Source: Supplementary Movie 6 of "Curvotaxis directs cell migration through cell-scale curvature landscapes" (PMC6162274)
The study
The authors make very smooth sinusoidal surfaces, with hills and valleys about the size of cells, and film adherent cells on them to test whether and how cells respond to surface curvature.

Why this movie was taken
It covers the early period after seeding on the S10/100 surface (nominal period 100 µm, 10 µm peak to valley); a companion movie covers a later period. The cells are untreated mouse mesenchymal stem cells (probably the C3H10T1/2 line listed in the paper) on a fibronectin-coated silicone (PDMS) replica. Cells appear white; the methods say live cells were stained with CellTracker Red and tracked on maximum projections of confocal z-stacks. The background is a topography map: blue is concave (valleys), yellow is convex (hills). Single panel, seen from above. The printed clock runs from 00:30:00 to 04:30:00 (h:min:s, time after seeding), 25 frames, so about 10 min apart. Scale bar 100 µm.

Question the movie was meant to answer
How do the cells move, and where are they relative to the hills and valleys, during the first hours after seeding?

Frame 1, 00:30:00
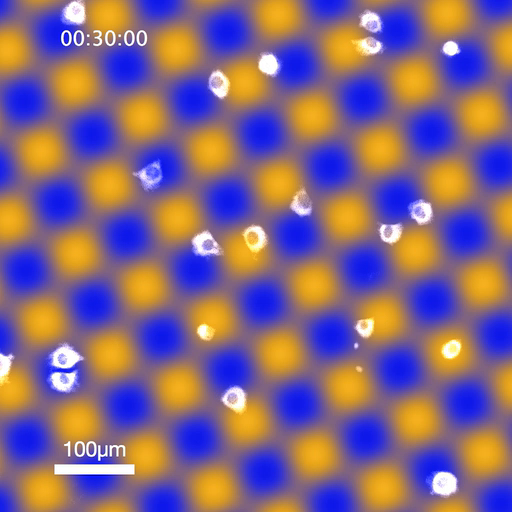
Mesenchymal stem cells are anchoring to a fibronectin-coated surface whose smooth hills and valleys are each somewhat wider than a newly attached cell. In adherent cells generally, integrins grip fibronectin, actin polymerisation pushes out lamellipodia, and actomyosin pulls against the adhesions; once front and rear become unequal, the cell migrates. On a curved substrate, that same contractile cortex could also bend or press on the nucleus, so curvature might bias where a cell goes without any chemical cue. The experiment asks whether it does.

At 30 minutes the cells are in early attachment and spreading. Most are compact, about 25–35 µm across, and the cytoplasmic dye leaves the nucleus as a darker oval in many of them. A few remain small, round and uniformly bright, probably thick and barely spread, while others have ruffled margins or a short pointed protrusion, the first hints of polarity. No cell is yet elongated.

Positions look mixed: a pair shares one valley, some cells sit on hills, and many lie on the slopes between. This probably reflects where they landed, though half an hour of unseen movement came first. The paired cells could be recent daughters or chance neighbours. Migration cannot be judged from one frame.

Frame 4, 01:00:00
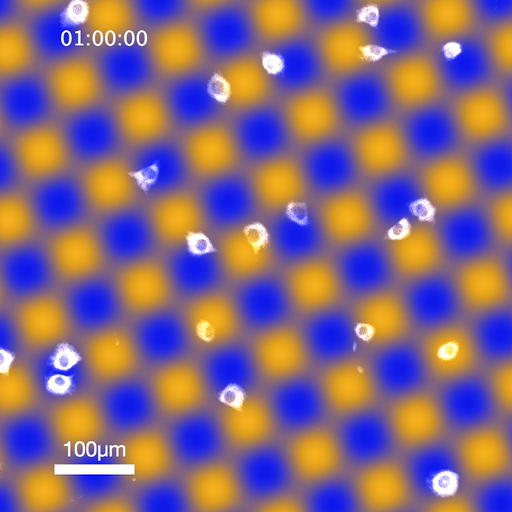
The cells are moving from attachment into polarisation and slow, short-range migration. Several bright, compact cells now show a darker nucleus inside the dyed cytoplasm, as expected when a cell flattens and its cytoplasm thins above and below the nucleus.

The clearest mover started on a slope with its tapered end toward a hill. It barely shifted for ten minutes, then advanced about 13 µm to the valley edge while that uphill end shortened, consistent with forward traction and actomyosin-driven rear retraction. A second slope cell went nearly as far, about 12 µm, bringing it closer both to a valley and to a neighbour. Another cell became spindle-shaped as it and its close neighbour drew apart, the neighbour by about 9 µm toward a hill, so cell–cell encounters could explain these directions as well as curvature could.

No shared downhill bias is established yet. The valley pair stays put, but another valley cell has edged outward with several pointed protrusions, and some hill cells remain on their hills. Adhesion and polarity probably still limit movement, and these descents could be chance.

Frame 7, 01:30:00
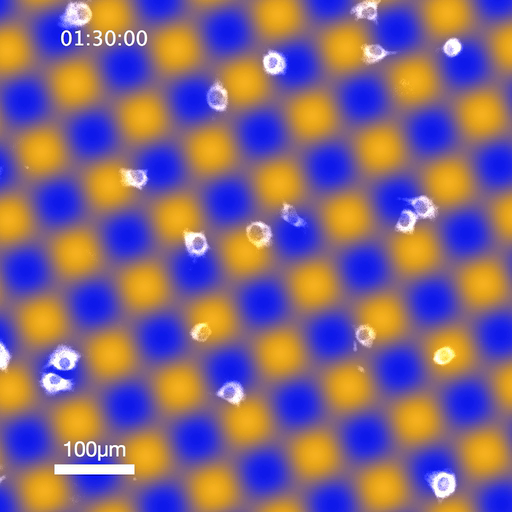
The cells are still spreading and polarising, and their short migrations still show no common downhill direction. The valley cell with several pointed protrusions has drawn them in and moved about 15 µm up the slope, so its leading side now reaches a hill. It kept moving through the half hour, which suggests established polarity: actin-driven advance in front, with adhesions released behind. Curvature at this depth therefore does not stop a cell from climbing.

Other cells shift the opposite way. One cell between a hill and a valley advanced about 15 µm valleyward until it met its neighbour, which extended a thin process into that same valley; attraction to the neighbour or chance could explain this as well as curvature. Another slope cell slid about 13 µm, mostly along the flank and only partly downhill. A weakly dyed cell became a spindle with one end in a valley and the other toward a hill, probably pulling on adhesions at both ends.

The valley pair largely holds its place, while the brightest hilltop cell has drifted about 8 µm from the summit without leaving its hill. One bright cell now reveals its nucleus as it flattens, while another remains round, so spreading is unsynchronised.

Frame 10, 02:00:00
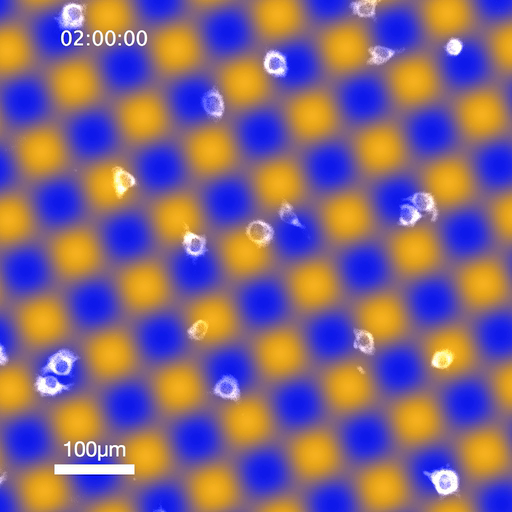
Directed crawling is now clear in a few mesenchymal stem cells, but they still disagree on direction. The valley cell that began climbing earlier has moved another 15 µm or so, and its body now lies on the hill's flank. Most of that advance came in the first ten minutes. It then slowed and fanned into a triangle, with a broad edge on the hill side and the nucleus behind, probably a wide actin-driven lamellipodium pulling the nucleus uphill.

Several slope cells shifted more modestly toward valleys. One moved about 7 µm inward while a corner stayed toward the hill, as expected if rear adhesions release late; the lower cell of the touching pair also edged into its valley. These steps hint at a concave bias but are about as small as undirected wandering.

The spindle cell lengthened its valley-side process with little body movement, so protrusion can precede translocation. The valley pair shifted slightly together without leaving. The bright hill cell crept about 5 µm further from its summit, making about 18 µm in all, yet it is still on convex ground.

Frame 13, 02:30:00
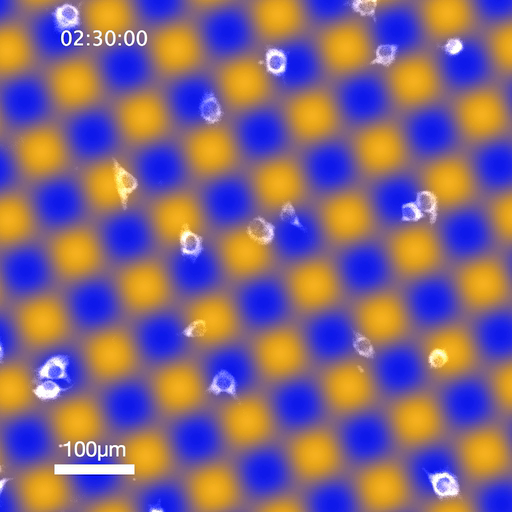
The cells are now changing shape more than they are travelling, and protrusion often fails to carry the cell body along. The climber on the hill's flank has drawn its broad edge into two opposite tips and lengthened steadily to about 60 µm, making it the longest cell so far. Its nucleus barely moved and remains on the side facing the valley it left, while one tip now points toward the margin of a second valley. Opposing traction at the tips probably stalled it, though resistance to bending over the hill is possible.

Another cell sent a thin process onto a hill within ten minutes, then withdrew it by the next; the valley spindle also shortened its process. One triangular cell shifted about 7 µm deeper into a valley with two corners lagging, and a hill-flank cell grew a tapered valleyward tip. In the valley pair, however, the upper cell drifted about 11 µm across the valley floor and the lower one about 7 µm outward. A concave bias is therefore still only suggested.

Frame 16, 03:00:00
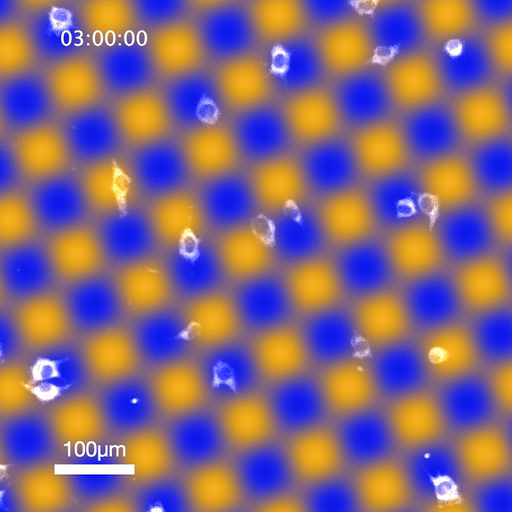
The cells go on making small moves in both directions, with somewhat more of them toward valleys than away, much as before. The hill-flank cell followed its tapered valleyward tip, moving its body about 8 µm downslope, and the triangular cell advanced about 11 µm deeper into its valley with two corners trailing, as expected when rear adhesions release late. The touching cells separated: one entered the valley and the other stayed on its slope with a lengthening tail, so contact repulsion could explain this as well as curvature.

Against the trend, the upper cell of the valley pair shifted about 11 µm outward while both partners extended thin processes, probably anchoring to the valley and neighbouring hill. The weakly dyed spindle, having shortened its valley process, moved about 6 µm back uphill with its broader end in front. The elongated climber's nucleus shifted roughly 8 µm toward the hilltop, while its lower tip lengthened over the shoulder into the edge of a second valley. Its arrest was therefore temporary, and curvature did not bar the nucleus. Two rounded cells remain barely spread, perhaps weakly adherent.

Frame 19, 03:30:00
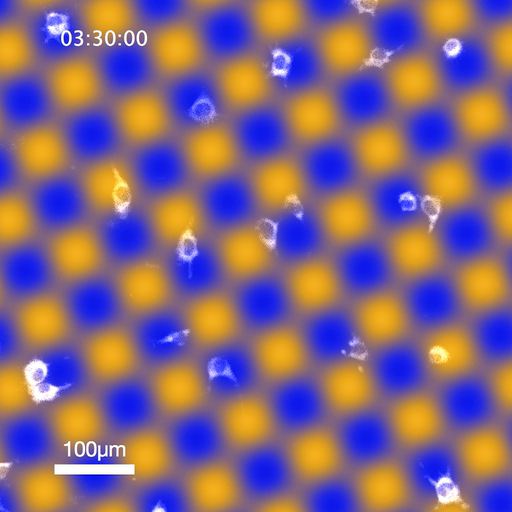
Two cells now carry their nuclei toward valleys by the longest steps of this interval, but the population as a whole does not move deeper into the valleys. The hill-flank cell extended its tip into the valley and then drew its rear off the slope, moving its body about 18 µm. The elongated climber is crossing the hill rather than turning back: its nucleus shifted about 14 µm toward the second valley, whose edge its lower tip had already reached, while a tapering tail still lies on the hill. Probably the adhesions at that leading end won the tug-of-war; curvature could have tipped the balance, though simple persistence is possible.

Another slope cell sent a thin process about 20 µm into a valley, but its nucleus barely followed, so probing still does not guarantee translocation. The triangular cell kept its rounded front and trailing corners and passed the valley centre toward the far side, so a valley does not simply stop a persistent cell.

Several cells go the other way. The upper cell of the valley pair withdrew its valley process and moved about 11 µm outward, still touching its partner. The weakly dyed spindle climbed another 6–7 µm, and one bright cell at a valley margin spread two arms around a hill's crest, as if straddling it.

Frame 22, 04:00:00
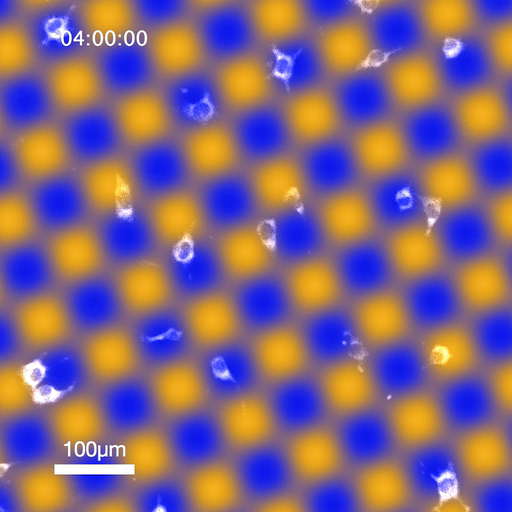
The cells are consolidating their positions more than making new long moves. Nuclei shift at most about 10 µm. The hill-flank cell that descended, now a thin spindle, has withdrawn its hill-side end, and its nucleus has followed by roughly 9 µm, so the whole cell now lies within the valley. The former climber shortened its hilltop tail by about 13 µm while its nucleus advanced about 8 µm toward the second valley and its bright front held still, consistent with actomyosin retraction of the rear pushing the cell body forward. The cell straddling a hill edged valleyward with both arms still anchored there.

Probing remains reversible. One slope cell withdrew its thin valley process within twenty minutes, leaving a faint remnant, perhaps membrane stuck to fibronectin. Another fanned branched protrusions into a valley without carrying its nucleus. The triangular cell stalled at the valley margin and lost one trailing corner, so its crossing may not continue.

The weakly dyed cell that had entered a valley early climbed another 7 µm, broad end first, onto a hill's flank. The bright hill cell stayed on its hill and sent a faint thread downslope. One small slope cell dimmed among loose bright fragments, so it may be damaged and its movement is a poor guide to curvature. Valley bias is still only a tendency.

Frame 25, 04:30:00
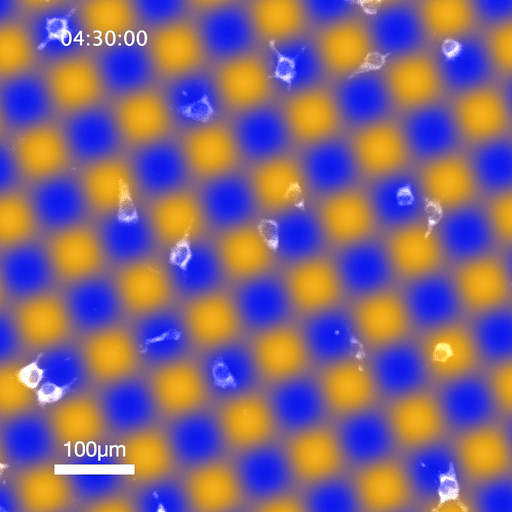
The cells end the movie still probing in all directions, with most bodies in valleys or on their flanks and little net travel. The former climber continues its sequence: its nucleus has moved a further 8 µm or so valleyward behind a broad front that barely advanced, as expected if rear contraction squeezes the nucleus forward. Its slope neighbour also shifted about 7 µm, but mostly along the valley's edge, while its hill-side tail stretched and stayed attached.

Residence in a valley does not silence protrusion. One valley cell extended a process roughly 25 µm onto the slope without moving its nucleus. The descended spindle kept its nucleus in place, and the far tip of its process bent along the opposite valley margin. The triangular cell, stalled at the margin, drew back about 9 µm the way it came, so its crossing failed. The valley pair's nuclei moved slightly apart, the upper cell outward and the lower inward.

The weakly dyed cell climbed another 6 µm and now lies on a hill's flank, about 25 µm above where it was at 02:30, and the bright hill cell never left its hill. Curvature may bias which excursions persist, but it clearly does not dictate direction. With few cells and no flat control here, even the bias remains a hypothesis.

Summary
Mesenchymal stem cells on fibronectin attach, flatten, polarise and then crawl by protrusion, adhesion and, probably, actomyosin retraction of the rear. At 00:30 most were compact and scattered over hills, slopes and valleys. By 01:30 several had short processes and moved in conflicting directions. One climbed out of its valley, and by 02:30 it had stretched to about 60 µm along a hill flank with its nucleus stalled.

The drift toward valleys was gradual from the start rather than a late switch. One slope cell moved nearly 50 µm into a valley, first meeting and then leaving a neighbour. A hill-flank cell extended a tip, then drew its body and rear into a valley, travelling roughly 50 µm overall and mostly after 02:30. A triangular cell entered another valley, stalled at its far margin and drew back. The climber crossed its hill and was descending toward a second valley with a tail still on the crest. Other cells went the opposite way: a valley pair moved outward, and a weakly dyed cell that had entered a valley early climbed about 25 µm onto a hill after 02:30. By 04:30 many bodies lay in or beside valleys, still probing.

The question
The movie answers partly. Cells move slowly and intermittently, typically about 5 µm and rarely over 15 µm per half hour, with reversible probing and tails that release late. Of 18 cells that can be followed, about ten end closer to a valley centre, seven end farther and one is unchanged. Their mean distance from the nearest valley centre falls from about 35 µm, close to the 37 µm expected for random placement, to about 28 µm, most of it before 03:00; cells on concave ground rise from nine to 13. That change is within what so few cells could show by chance. The movie therefore supports at most a modest valley tendency and cannot prove that curvature causes it, because some cells touch and there is no flat control. In the companion movie at 16 h most cells lie in or beside valleys, which fits a slow accumulation, though those are different cells.

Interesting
1. Several descending cells keep a thin tail on a hill while the nucleus lies valleyward (03:30, 04:30). Late-releasing adhesions, or a nucleus pushed away from convexity, could explain this; in human mesenchymal stem cells on larger convex structures, cytoskeletal force does deform the nucleus [PMC5323878]. I am confident of the shape, not the cause. Image nuclei and paxillin together, then inhibit myosin II or disrupt nucleus–cytoskeleton linkage.

2. The valley pair stays together while shifting outward, whereas another touching pair separates after 02:30. Cell–cell contact may compete with curvature, or these may be chance differences. My confidence is low with two pairs. Compare isolated and paired cells at matched starting positions, with and without cadherin blockade.

3. Several valley cells end with branched processes reaching up the slopes, one with arms around a hill's crest, while the persistent hill cell remains compact. Concavity might favour suspended or multidirectional protrusions, as when human mesenchymal stem cells in concave pits lift their bodies and hold on at peripheral adhesion points [PMC5323878], or the hill cell may simply be poorly spread. My confidence is low. Measure spreading, cell height and adhesions by curvature in three dimensions, excluding poorly attached cells.

